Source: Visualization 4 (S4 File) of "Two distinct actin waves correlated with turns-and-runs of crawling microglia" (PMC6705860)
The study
The authors culture primary microglia from the cerebral cortex of 1-2-day-old Sprague Dawley rats and use several kinds of microscopy to ask how activity within a crawling cell relates to the path it takes.

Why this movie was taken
It follows the shape, surface and movement of a microglial cell crawling without confinement on a flat, poly-D-lysine-coated coverslip, plated sparsely, with no drug or external stimulus. It is label-free phase-contrast imaging in a single panel: grey levels reflect optical phase differences, not a specific protein. Frames are 15 s apart; the printed clock (m = minutes) runs from 0.00 to 82.25. The bar's length is not printed; the matching figure uses a 10 µm bar, but it is uncertain that this one is the same. The view may have been cropped or realigned to follow the cell, so position in the frame may not show true displacement.

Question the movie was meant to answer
As the cell crawls, what changes can be seen in its outline and across its surface, where and when do they occur, and do they relate to how the cell body moves?

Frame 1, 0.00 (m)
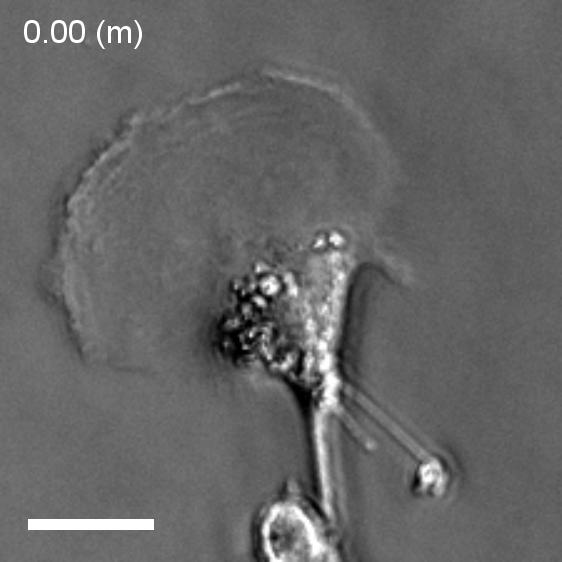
Microglia are the brain's resident immune cells, and they crawl by dividing labour between front and rear. In crawling cells generally, branched actin polymerising under the membrane pushes out a thin lamellipodium, adhesions give it grip, and myosin II contraction hauls the thick cell body forward and peels off the rear. Here nothing guides the cell except its adhesion to poly-D-lysine, so the movie asks whether activity at the edge and across the sheet relates to how the body moves.

This cell is already strongly polarised. It has spread a broad, fan-shaped lamellipodium, so thin that it barely differs from the background, around one side of a compact body. The fan's rim is thickened and irregular, which suggests ruffling, and faint curved bands lie just inside and parallel to it; these could be ruffles, actin arcs or travelling waves, and one frame cannot say which. The body is packed with refractile granules, probably vacuoles, lysosomes or lipid droplets, which seem largely excluded from the sheet; the nucleus is not clearly resolved. Behind it the cell tapers into a taut tail and thinner processes, probably still anchored and under tension. The tail reaches a rounded object, perhaps another cell. Direction and speed cannot yet be judged.

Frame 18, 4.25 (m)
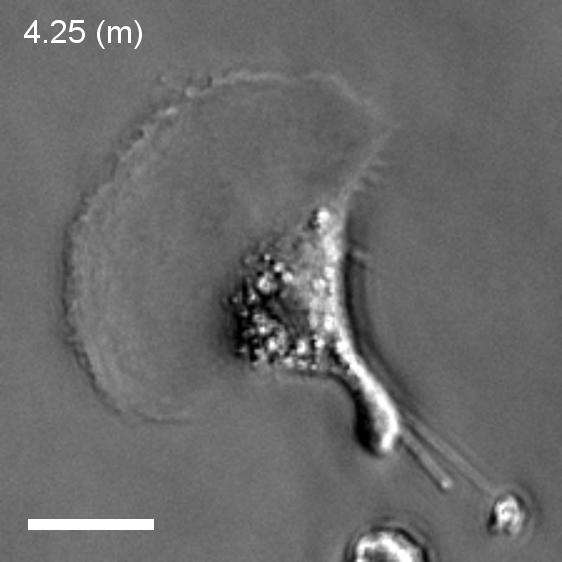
The microglia is crawling forward and has let go of its long tail. The tail stays stretched until about 2.00, is free and blunt-ended by 2.75, then shortens into a thick club, as expected when rear adhesions fail under tension and cortical actomyosin gathers in the slack. The rounded object stays behind, so it was not part of this cell.

That object, the debris and the tip of the short rear process all shift rearward together relative to the cell. If they mark the substrate, the view is tracking a cell advancing away from them. This drift precedes tail release and shows no obvious jump afterward, suggesting that the tail was not the main brake.

The lamellipodium also reorients: it extends along the flank farthest from the debris, while the opposite flank withdraws into a straight, then concave margin with short spikes, probably retraction fibres. This suggests protrusion is being redistributed along the rim, perhaps the start of a turn. The inner bands remain ambiguous.

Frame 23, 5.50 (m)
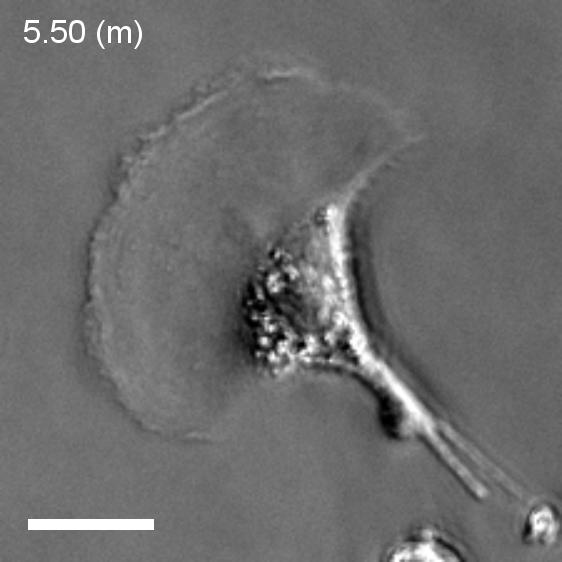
The microglia keeps advancing while drawing its detached tail back into the body, but its rear is still held. Measured against the debris, the granule-filled body moves forward at least as far as the leading rim, so the body keeps up with the front. The freed club shrinks to a side bulge on the remaining rear process. That process becomes the cell's main taper, and its tip still moves with the debris, so it is probably a surviving adhesion under tension.

The far corner of the fan also stays nearly fixed relative to the substrate. Between these two holds the rear margin deepens into a smooth arc and loses most of its short spikes and its small stub, as expected if cortical actomyosin pulls on an edge pinned at both ends.

At the front, the rim roughens patchily. By 5.50 a bright ridge lies inside a fainter outer margin, consistent with a ruffle left behind by new lamellipodium or moving rearward.

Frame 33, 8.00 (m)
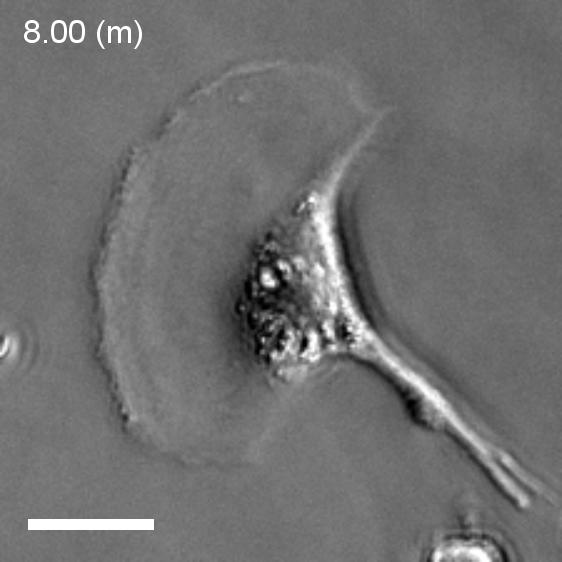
The microglia keeps crawling but shifts its lamellipodium sideways, losing ground at one end of the fan and gaining it at the other. The far corner, which pinned the rear margin, stays extended until about 6.25, then draws in and forward relative to the substrate. This suggests its adhesions gave way and rear-margin tension pulled it in. Meanwhile the opposite flank, beside the rear process, spreads steadily outward and back toward the body, reversing the earlier asymmetry. Both changes overlap in time, but the movie cannot say whether one drives the other.

The rear process still holds: its tip moves with the debris while the cell advances, so the process stretches and its bulge flattens, perhaps by feeding membrane and cytoplasm into it. A particle entering from ahead of the cell drifts rearward too, strengthening the case that the view tracks a moving cell. Body and leading rim advance by similar amounts. The rim stays finely ruffled, but the bright ridge has gone, so that ruffle was transient.

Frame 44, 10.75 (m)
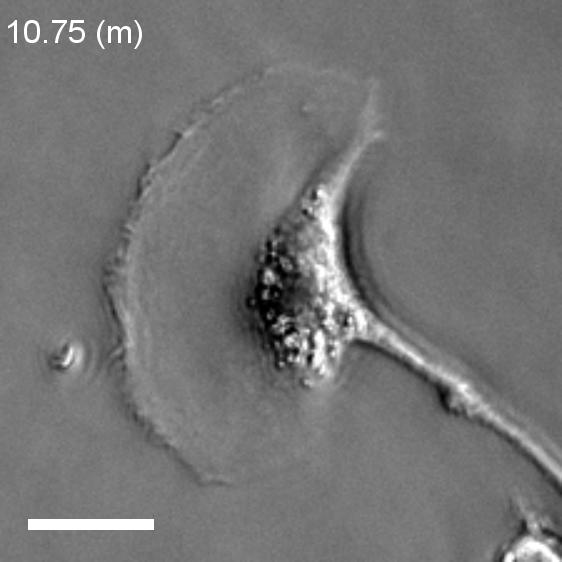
The microglia keeps crawling and releases a lingering hold at the far corner of its fan, where a new lobe then appears. Until about 9.75 the fine spike at that corner trails back with the debris, behaving like a retraction fibre still stuck to the coverslip. By 10.25 it is a short stub, so this last adhesion probably failed within half a minute, and the sheet now extends past it. The corner's detachment was therefore less complete than the previous note implied.

The body does not visibly lurch at that release: over the interval it and the leading rim advance by similar amounts. The rear process lengthens and its bulge shrinks, consistent with continued stretching, although its tip is now out of view.

Rim ruffling fluctuates: coarse serrations around 9.00 soften by 9.75, then a feathery double edge forms mid-front by 10.75, probably lamellipodium lifting and folding back between pulses of protrusion. Because body advance stays matched to the front meanwhile, no single ruffle clearly drives a step forward.

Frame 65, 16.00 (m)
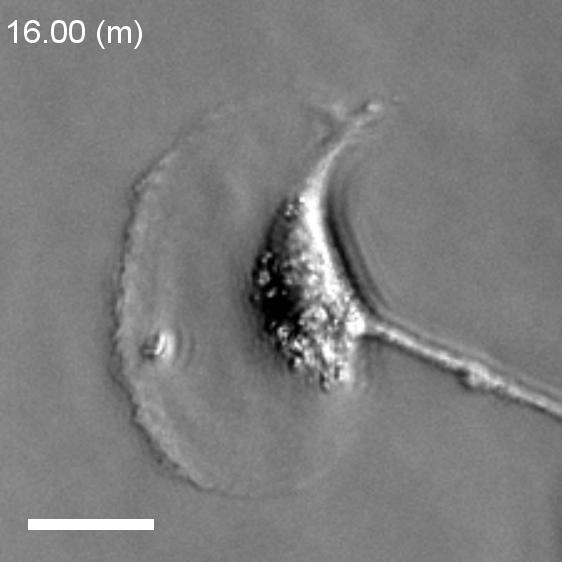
The microglia keeps crawling and drives its lamellipodium past a particle without visibly deflecting. The rim meets the particle at about 13.50, and by 16.00 the particle lies well inside the sheet with a continuous margin ahead of it. The particle keeps its place against faint markings of the coverslip before, during and after this contact, so the cell does not push or carry it: the sheet most likely spreads over a stuck particle. Its rearward drift eases between about 14.75 and 16.00, but the coverslip markings slow with it, so the cell itself crawled a little more slowly. Nothing shows engulfment.

The fan also shifts flanks. Its far corner recedes into a narrow arm with a blunt, forked tip, consistent with retraction around residual adhesions, while the flank beside the rear process broadens. The coarsest rim folds appear there by 16.00.

The rear process swings as the cell advances and thins near the body, but its bulge keeps nearly the same distance from the body. Any stretching is therefore mostly beyond the bulge, or the unseen tip is sliding; the earlier inference of uniform stretch needs that correction.

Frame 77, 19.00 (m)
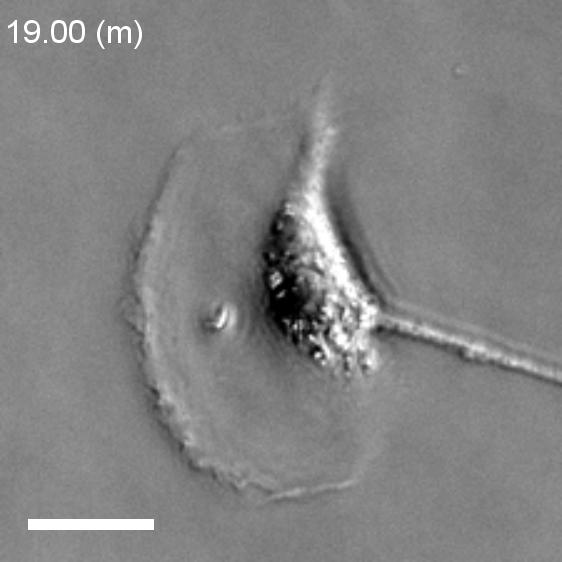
The microglia turns toward its near flank and slides its lamellipodium past the particle without carrying it. From about 17.00 its path over the coverslip bends by roughly 30°, the start of a clear change of course. Inside the sheet, the particle drifts toward the body by nearly the same distance and direction as a speck outside the cell, so it is probably stuck to the coverslip under the sheet. A particle riding on top should instead have been swept rearward by cortical flow. This argues against engulfment so far.

At the far flank, the forked arm loses its hold. Its outer prong recoils forward between 16.00 and 17.50, outpacing the cell, then merges into a shorter, thicker arm, consistent with adhesion failure under contractile tension. The body meanwhile rotates with the path: its far pole advances more than its granule-rich near pole. The arm's release may permit this, but causation is unproven.

Rim and body otherwise advance together while coarse folds sharpen around the near flank. The rear process's bulge travels forward with the cell, so that stretch is not firmly anchored.

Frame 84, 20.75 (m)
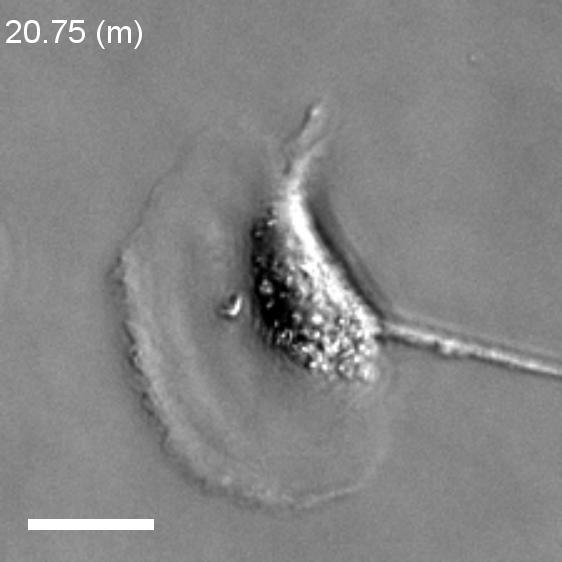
The microglia keeps turning toward its near flank while the hold on its far arm finally fails. The arm's tip stays nearly still against the coverslip until about 20.50, then snaps toward the body by 20.75 as a thin stalk with a small knob. This fits the last adhesions failing within one frame under contractile tension. The path had already bent and the body's far pole was already swinging forward before this recoil, so the release cannot have started the turn.

The particle again drifts with the outside speck, strengthening the case that it is stuck to the coverslip; the body front has now nearly reached it.

Along the far front, a coarse fold juts out at 20.00 and is gone by 20.25. The rim there then becomes thin and steps back from the ruffled near front. Curved bands within the sheet grow clearer from about 20.25. They lie parallel to the rim and keep roughly the same distance from it, so they look more like standing folds or differences in sheet thickness than waves crossing the cell. Body and front still advance similarly.

On the rear process, the bulge now moves toward the body, suggesting that it is being reeled in or transported.

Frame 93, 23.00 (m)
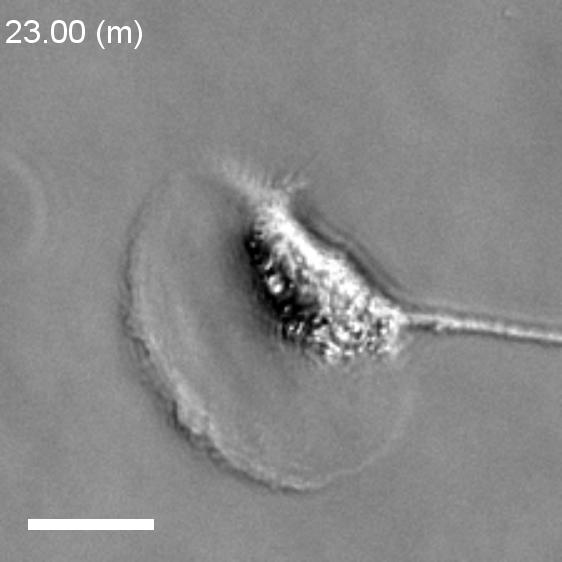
The microglia draws its freed far arm into the cell and pivots its body. After the fast snap, the arm shortens gradually, with spikes evident by 22.00 and only a brush of short ones left by 23.00. These are probably retraction fibres or folded membrane. The rear margin, concave while both ends were held, becomes nearly straight, then slightly bulged, as expected once one pin is lost. The far pole again advances much more than the granule-rich near pole.

The body front reaches the particle around 21.50 and advances over its position by 22.50; by 23.00 the particle is no longer distinguishable. It kept drifting with the outside speck while visible, so the body probably rolled or slid over a stuck particle. Uptake cannot be excluded.

The fan's far corner draws in and its far rim smooths, while coarse folds persist along the near front. The inner bands stay faintly visible as two or three stripes parallel to the rim and show no travel across the sheet. The rear process's bulge nears the body, supporting reeling-in or transport.

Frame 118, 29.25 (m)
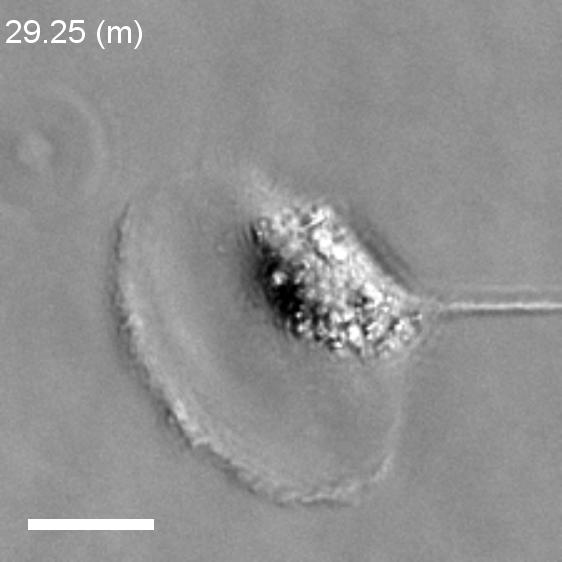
The microglia slows to about half its earlier speed while it resolves its far rear arm into a broader, more compact body. From about 25.00 to the end of this interval the ringed object and other coverslip marks drift past only half as fast as before, although the lamellipodium stays spread.

The brush of short spikes dwindles until about 25.00, then is lost, leaving a faint veil at the far pole. From 26.00 that pole widens and coarse bright detail becomes visible there. Part of it is probably the overrun particle, because the brightest spot, from about 27.00, lies where a particle stuck to the coverslip should now be; the rest may be cytoplasm and vesicles filling space reclaimed from the arm. The slow crawl coincides with the body lying over that point, but nothing shows that the particle holds it back.

The rear process's bulge merges with the body by about 26.00, supporting reeling-in or transport. The remaining process is thin and straight, with a cone at its base, consistent with a strand still under tension.

The near flank of the fan, previously broadening, now straightens and draws in, meeting the front at a ruffled corner. Coarse near-front folds give way to finer serrations along much of the rim. Curved inner bands persist at a nearly constant distance from the rim, and the sheet ahead of the body deepens slightly.

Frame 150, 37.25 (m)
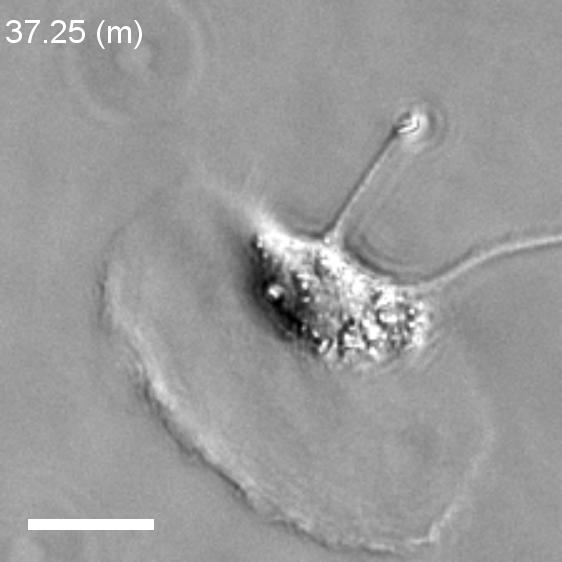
The microglia pushes its front ahead while its body lags, then speeds up and crawls off a stuck point beneath its rear, drawing a membrane tether from it. A refractile knob already visible at the body's rear margin at 29.25 emerges by 30.50, and its broad neck narrows to a thin stalk by 36.00. The knob moves almost exactly with the ringed object, so both are probably fixed to the substrate. It emerges where the particle overrun around 22.50 should lie if it had stayed stuck, so it is very probably that particle, with membrane still attached to it; complete uptake is unlikely.

Until about 32.00 the cell still crawls slowly, but the rim keeps gaining ground, so the sheet ahead of the body deepens, by about a quarter on the near side by 34.00. After about 32.00 the cell's speed roughly doubles despite the tether, and by 37.25 the body has begun to close the gap. Protrusion therefore led and the body followed over minutes; this order fits the front pulling the body, but does not prove it. The rear margin becomes concave around the tether, as expected of contractile cortex pinned locally. The other rear process bends, so it may have gone slack or be held along its length.

Meanwhile the near flank spreads outward again, reversing its withdrawal. Inner bands clear around 32.00 lie parallel to the rim and do not visibly travel.

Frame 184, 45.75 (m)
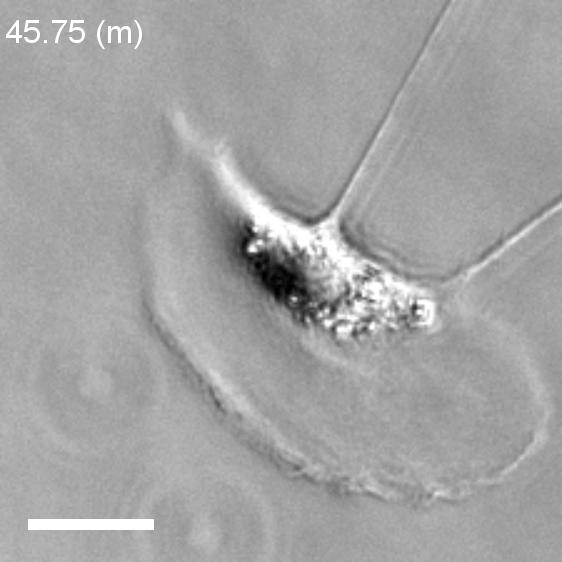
The microglia keeps crawling despite two rear strands and skews its lamellipodium toward the near flank. Measured against the knob and a newly entering ringed object, which stay together, the body advances steadily and almost straight. Its tether nearly doubles in length by 43.00 without breaking, so membrane is probably being fed into it. The tether's base pulls the rear margin into a cone, consistent with tension. The other rear process loses its bend by about 43.00, suggesting slack taken up between the moving cell and a hold out of view.

The near flank bulges into a broad lobe, while the far rim smooths and gains little ground. Because the body advances more than that rim, the sheet ahead of it becomes about a third shallower: the body catches up with the front.

The far pole draws out into a tapered arm, and the rear margin becomes more concave. The arm's tip stays nearly fixed to the substrate after 44.25, suggesting renewed adhesion. On the sheet close to the body, a hooked ridge flares beside the near pole at 43.50–43.75, and a curved ridge appears just ahead of the body at 45.50–45.75. These are probably short-lived dorsal ruffles; neither travels far enough to give a direction.

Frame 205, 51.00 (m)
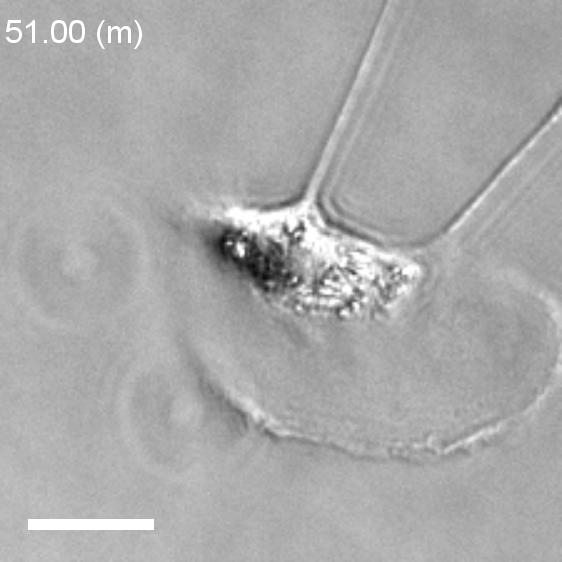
The microglia turns toward its near flank as the hold on its far arm fails. The arm's tip still drifts largely with the ringed objects until about 46.50, then moves forward faster than the cell and is absorbed by 50.00–51.00. The renewed adhesions therefore probably gave way, but contraction reels this thick arm in over minutes, without the earlier one-frame jump.

The path starts to bend within about a minute of the release and has swung by roughly 55° by 51.00. The body's pivot comes slightly later: after about 48.50 the near pole lags while the far pole keeps advancing. This order allows the release to have freed the turn, without proving it. Meanwhile the far rim draws in and the near lobe spreads, so protrusion is biased toward the new heading. Both rear strands swing relative to the cell but stay straight, as expected for anchored, taut strands trailing a cell that has changed course.

The body again gains slightly more ground than the front. The curved ridge ahead of the body is gone by 46.25, but short ridges flare beside the body between 46.50 and 47.75, and another appears by 51.00. Such dorsal ruffles accompany the turn; they show no clear travel, so they cannot be said to drive it.

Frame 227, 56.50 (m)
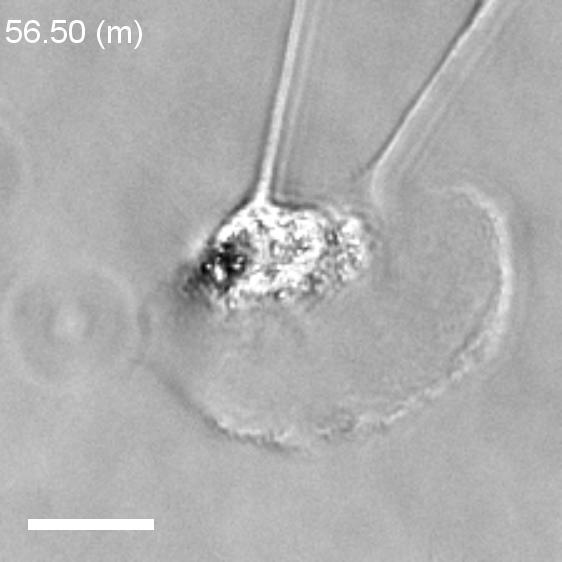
The microglia completes its turn toward the near flank, and its body now follows. Judged against the ringed objects, which drift together and are probably fixed to the coverslip, its path bends gradually through the whole interval, by roughly a further 35°, without an obvious pause or lurch. The far pole gains more ground than the near pole, so the body pivots and shortens into a compact oval, probably as contractile cortex gathers in its rear.

A small projection at the far pole is visible around 53.75, shrinks to a knob by 54.75 and is absorbed by 55.50, perhaps the last trace of the released arm. The far rim draws in while the near lobe wraps beside the body, keeping protrusion biased toward the new heading.

Both rear strands swing but stay straight. The outer one's base lags and now joins thin sheet instead of the body's edge, suggesting that the body has moved away from that hold.

Coarse rim folds, short ridges beside the body until about 52.00 and a faint patch ahead of it at 54.50–54.75 are transient. They coincide with the turn, but no wave direction can be assigned.

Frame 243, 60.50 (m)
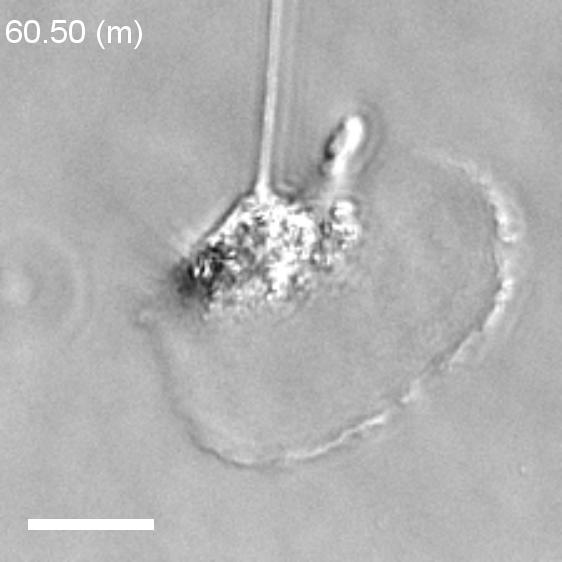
The microglia releases its outer rear process and reels it in while continuing toward the near flank. Before release, from 56.50 to 58.50, the strand stays straight but its base slides back beside the body's near pole, so the separation I described was temporary. Between 58.50 and 59.25 its hold gives way: a blunt free end appears on a thickened, beaded strand, which shortens to roughly half that length by 60.50 and bunches into a club. This repeats the early tail release and fits adhesion failure followed by elastic recoil and probably actomyosin contraction.

The body shows no clear lurch at release, so this process was probably not the main brake. The remaining strand stays taut, drawing its base into a cone and leaving the body's far rear margin straight.

Judged against the ringed object, the front advances slightly more than the body, deepening the sheet ahead. The far rim smooths while coarse ruffles persist on the near flank, so edge activity still favours the new heading.

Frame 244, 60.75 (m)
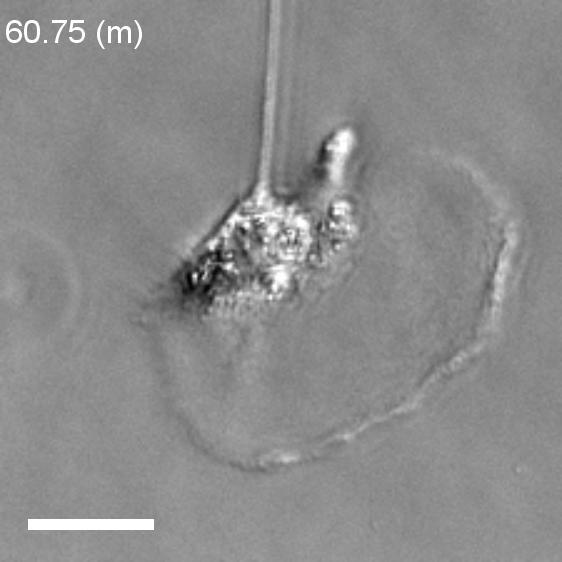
The microglia continues reeling in its freed outer process. Within this 15 s step the club's tip moves closer to the body and its beaded outline becomes a smoother, slightly shorter rod. The shortening is modest, so the retraction is probably now a gradual actomyosin-driven gathering of slack rather than a sudden recoil. The remaining strand stays straight with its base still drawn into a cone, so that hold persists.

The rim and body keep nearly the same spacing. The ringed object and a speck outside the cell both shift slightly away from the near flank, consistent with continued slow crawling toward it and no lurch.

A short ridge appears on the sheet just ahead of the body, running from the body toward the rim. The whole field dims between these frames, but the ridge remains once the two are matched in brightness and is absent from the earlier one, so it is probably a real dorsal ruffle starting within 15 s. The near-flank rim also looks slightly smoother, but that change is too small to separate from the change in exposure.

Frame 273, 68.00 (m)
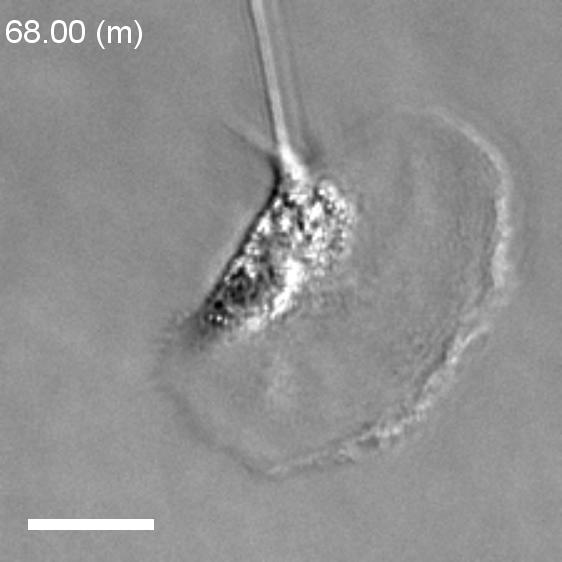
The microglia absorbs its freed process and aligns its body across the new heading. The club shrinks steadily and is gone by 64.50, about five minutes after release, consistent with cortical contraction returning membrane and cytoplasm to the body. The body then elongates into a spindle with a straight, steep rear margin as its far pole swings forward. The ringed object recedes faster after about 63.25, hinting at a modest speed-up once the club is nearly absorbed, but it is too blurred to show a causal step.

The remaining strand swings but stays straight, and its base thickens into a longer cone, as expected under tension. A fine spike trailing from that cone by 66.75 is probably a retraction fibre.

The lamellipodium extends farther back along the near flank, leaving a more symmetrical fan ahead of the body. Bands flare on the sheet just ahead of the body at about 63.25, 65.50 and 66.50. Each lasts a minute or two and stays nearly in place over the coverslip while the body advances toward it; the next then appears farther forward. They are therefore better read as successive dorsal ruffles than as one wave travelling outward. The path stays nearly straight through them, so such a band does not by itself turn the cell. Front and body stay closely coupled on the near side.

